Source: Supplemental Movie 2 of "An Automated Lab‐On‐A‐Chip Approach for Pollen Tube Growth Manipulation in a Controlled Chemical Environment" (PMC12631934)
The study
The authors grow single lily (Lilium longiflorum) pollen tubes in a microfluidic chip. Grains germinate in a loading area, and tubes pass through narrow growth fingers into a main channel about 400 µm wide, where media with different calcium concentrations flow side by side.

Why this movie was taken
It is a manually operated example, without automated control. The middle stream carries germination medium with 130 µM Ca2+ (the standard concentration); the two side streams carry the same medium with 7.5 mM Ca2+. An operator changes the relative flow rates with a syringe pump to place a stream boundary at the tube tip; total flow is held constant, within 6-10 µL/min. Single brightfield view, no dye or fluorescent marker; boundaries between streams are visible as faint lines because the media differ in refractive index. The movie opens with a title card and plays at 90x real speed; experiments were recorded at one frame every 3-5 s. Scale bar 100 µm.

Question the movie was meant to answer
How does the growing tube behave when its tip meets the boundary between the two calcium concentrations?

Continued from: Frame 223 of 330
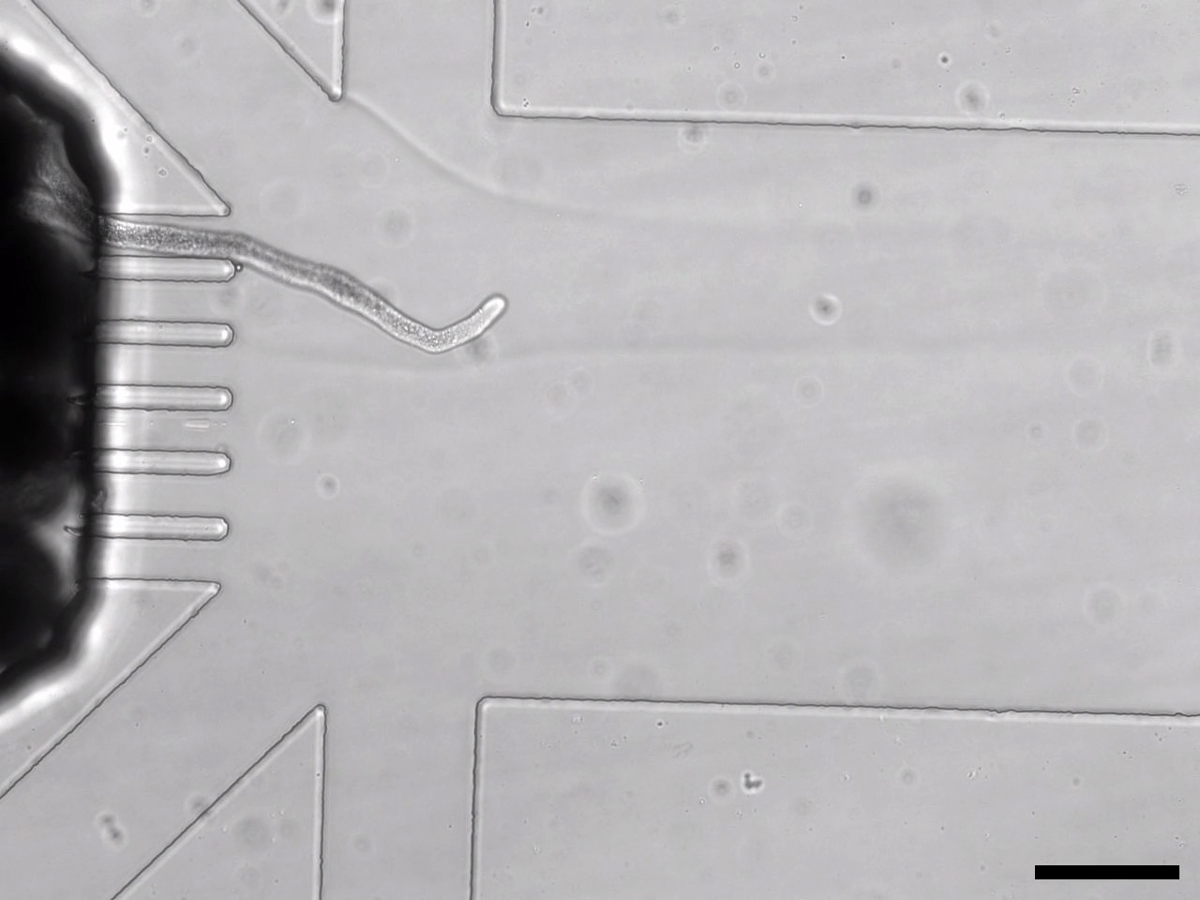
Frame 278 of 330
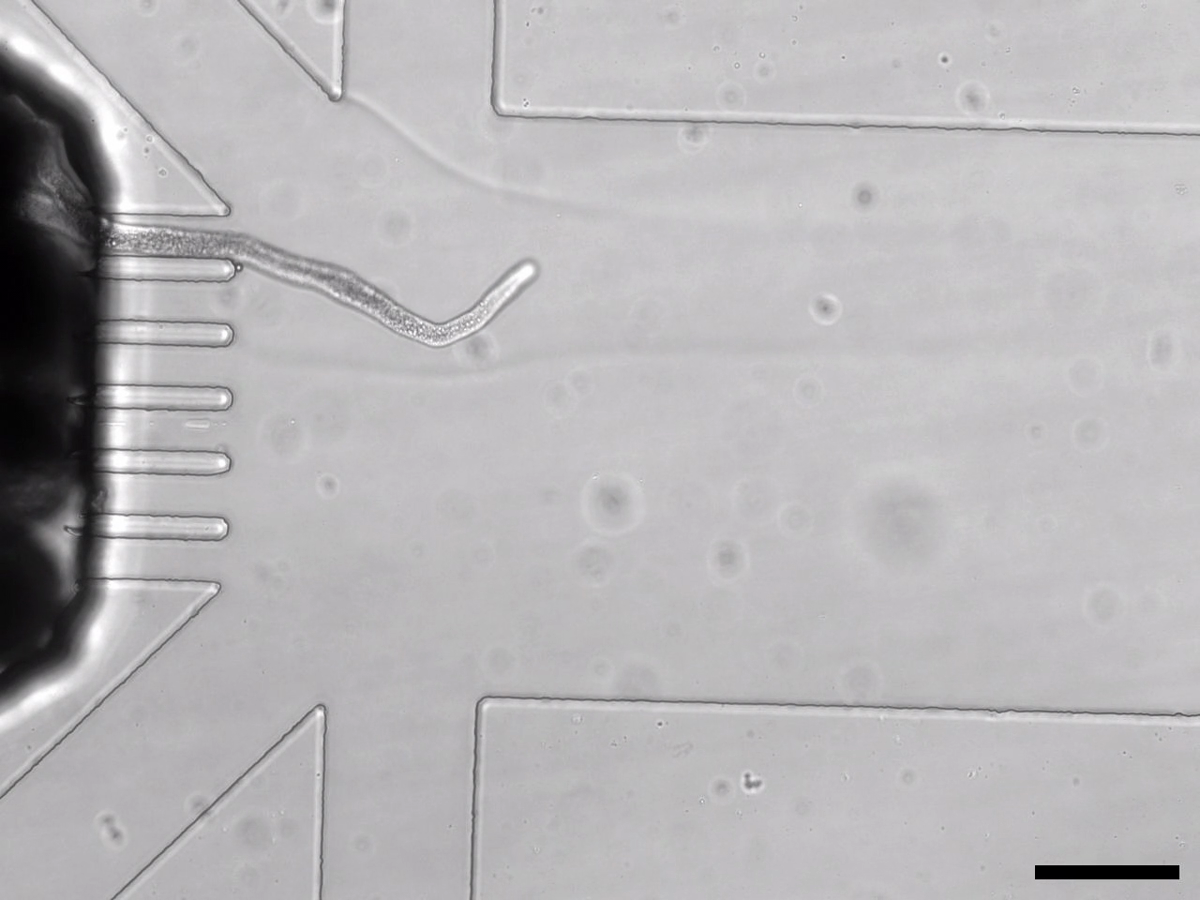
The tube grows steadily away from the mid-channel line, and its growth site now seems to have re-centred. Measured from the main bend, it has added about 28 µm, or 0.10-0.17 µm/s at 3-5 s per frame, so the modest slowing of the last interval did not persist. The new segment is nearly straight, so the dome is adding little curvature while the line stays more than 30 µm away. This fits steering that occurs only when the boundary is close, rather than continued wandering.

The apex has also drifted out of focus, so it is probably climbing or dipping in the channel, and lengths measured in the image are minimum values.

The set shank has also pivoted slightly near the finger's exit, its main bend moving about 5 µm away from the line without visibly changing shape. Shifting flow or contact with the finger wall probably moved it passively, and this could account for a few degrees of heading change, but not the sharp bend.

The intact dome is now about 60 µm from the line and 45-50 µm from the inlet-divider boundary. A second boundary has not yet been tested.

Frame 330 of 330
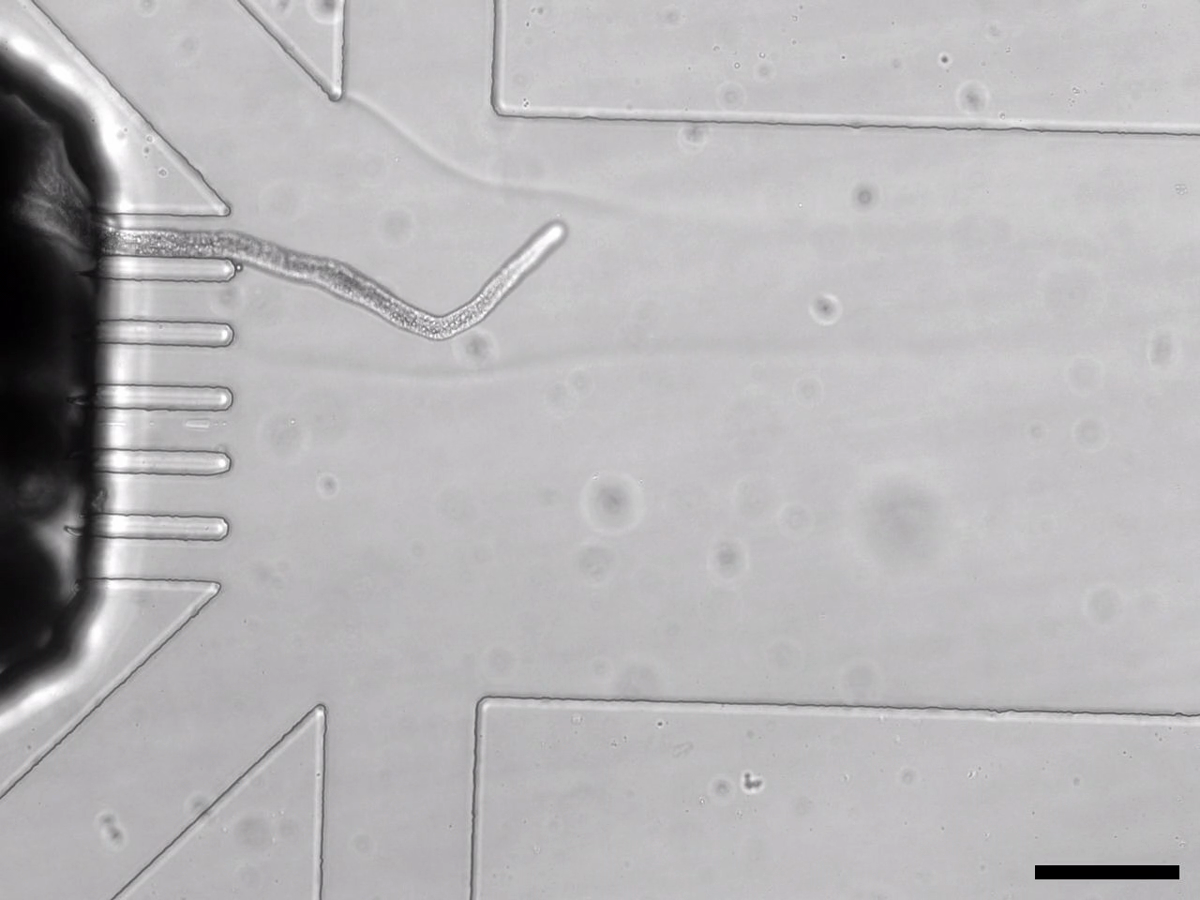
The tube finishes the movie as a living, growing cell heading almost straight away from the mid-channel line, so its turning was followed by a lasting new growth axis. It adds about 28 µm, or 0.11-0.18 µm/s at 3-5 s per frame, within the range before the turn. The dome stays intact, though too defocused to judge its clear cap. Secretion probably remains centred on the apex. The set shank pivots roughly another 5 µm, presumably carried passively, which adds only a few degrees to the heading.

The dome is now nearly 90 µm from the mid-channel line and about 15-20 µm from the inlet-divider boundary, which has itself shifted about 5 µm away from it. The tube does not reach that boundary, so turning at the opposite edge goes untested. Both of its turning steps began as the mid-channel line came level with the dome, and none has followed since the line withdrew. This timing supports avoidance of 7.5 mM calcium, without bursting or arrest, but one unlabelled tube cannot separate wall stiffening from altered calcium signalling, or exclude chance.

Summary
A lily pollen tube extends by secreting membrane and pectin at its dome while turgor stretches the newest wall. The wall behind sets, so the shank records past steering. From frame 61 to frame 330, about 13-22 min at 3-5 s per frame, this tube stayed intact and added roughly 140-145 µm, averaging 0.11-0.18 µm/s.

It grew on a nearly constant heading until about frame 106. By frame 113 (2.5-4.5 min after frame 61), shifting flow had brought a faint mid-channel line level with the dome's centre. The growth site then swung away, mostly between frames 108 and 133 (about 1-2 min), reaching 55-60° from the old axis by frame 172. Growth dipped by about a quarter during the sharpest bending, then recovered. The line retreated, came back to the dome's outer flank around frame 170, and the tube turned another 15-20°, mostly by frame 190. Its heading then changed little to the end, where the dome lay nearly 90 µm from the line and 15-20 µm short of the inlet-divider boundary. The secretion zone probably shifted toward the flank facing away from the line, then re-centred; neither secretion nor calcium was imaged.

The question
The movie answers this in large part. A tube reached a stream line and turned away in two steps, by about 70-80° in total, without bursting or a lasting stall, then held its new axis. Each step coincided with the line coming level with the dome, and none followed once it withdrew. If 7.5 mM calcium lay beyond that line, the tube avoided high calcium and remained in 130 µM.

That identity is inferred but likely: the line's contrast mirrors that of the inlet-divider boundary, no line leaves the opposite divider, and the study's flow-only movie of this chip design (Supplemental Movie 1) shows two boundaries and no visible junction between the middle streams. In the study's fluorescent movies with 10 and 20 mM side streams (Supplemental Movies 3 and 7), tubes also turned away from visible boundaries. Here the tube never meets the inlet-divider boundary, and there is no uniform-calcium control. Chance or flow remains possible, and the mechanism is unresolved.

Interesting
1. The turn came in two steps, each matching an approach of the line (about frames 108-133 and 170-190). The tip may therefore respond within a minute or two and re-centre when the cue leaves. Confidence is moderate for the first step and lower for the second, because a particle stuck to the dome at frame 177. Brief, reversible boundary approaches with ROP and calcium reporters would test this.

2. The tube slowed only briefly while turning, suggesting that expansion was mainly redistributed across the dome rather than globally inhibited. Confidence is moderate, since lily tubes normally pulse with a period near 40 s [PMC6092427] and the dip could include a slow phase. Faster tip imaging with pectin and vesicle labels could show whether one flank slows as the other gains.

3. The line bows away from the tube near its bend (frames 223 and 330), and the shank pivots about 10 µm in total. The tube may divert flow and alter its own calcium exposure; boundaries also bulge around the tubes in Supplemental Movies 3 and 7. Pump changes could still explain the pivot. Confidence is moderate for the bowing and low for its effect on the cell. A fluorescent tracer at fixed pump settings, with an inert fibre in place of the tube, would test it.

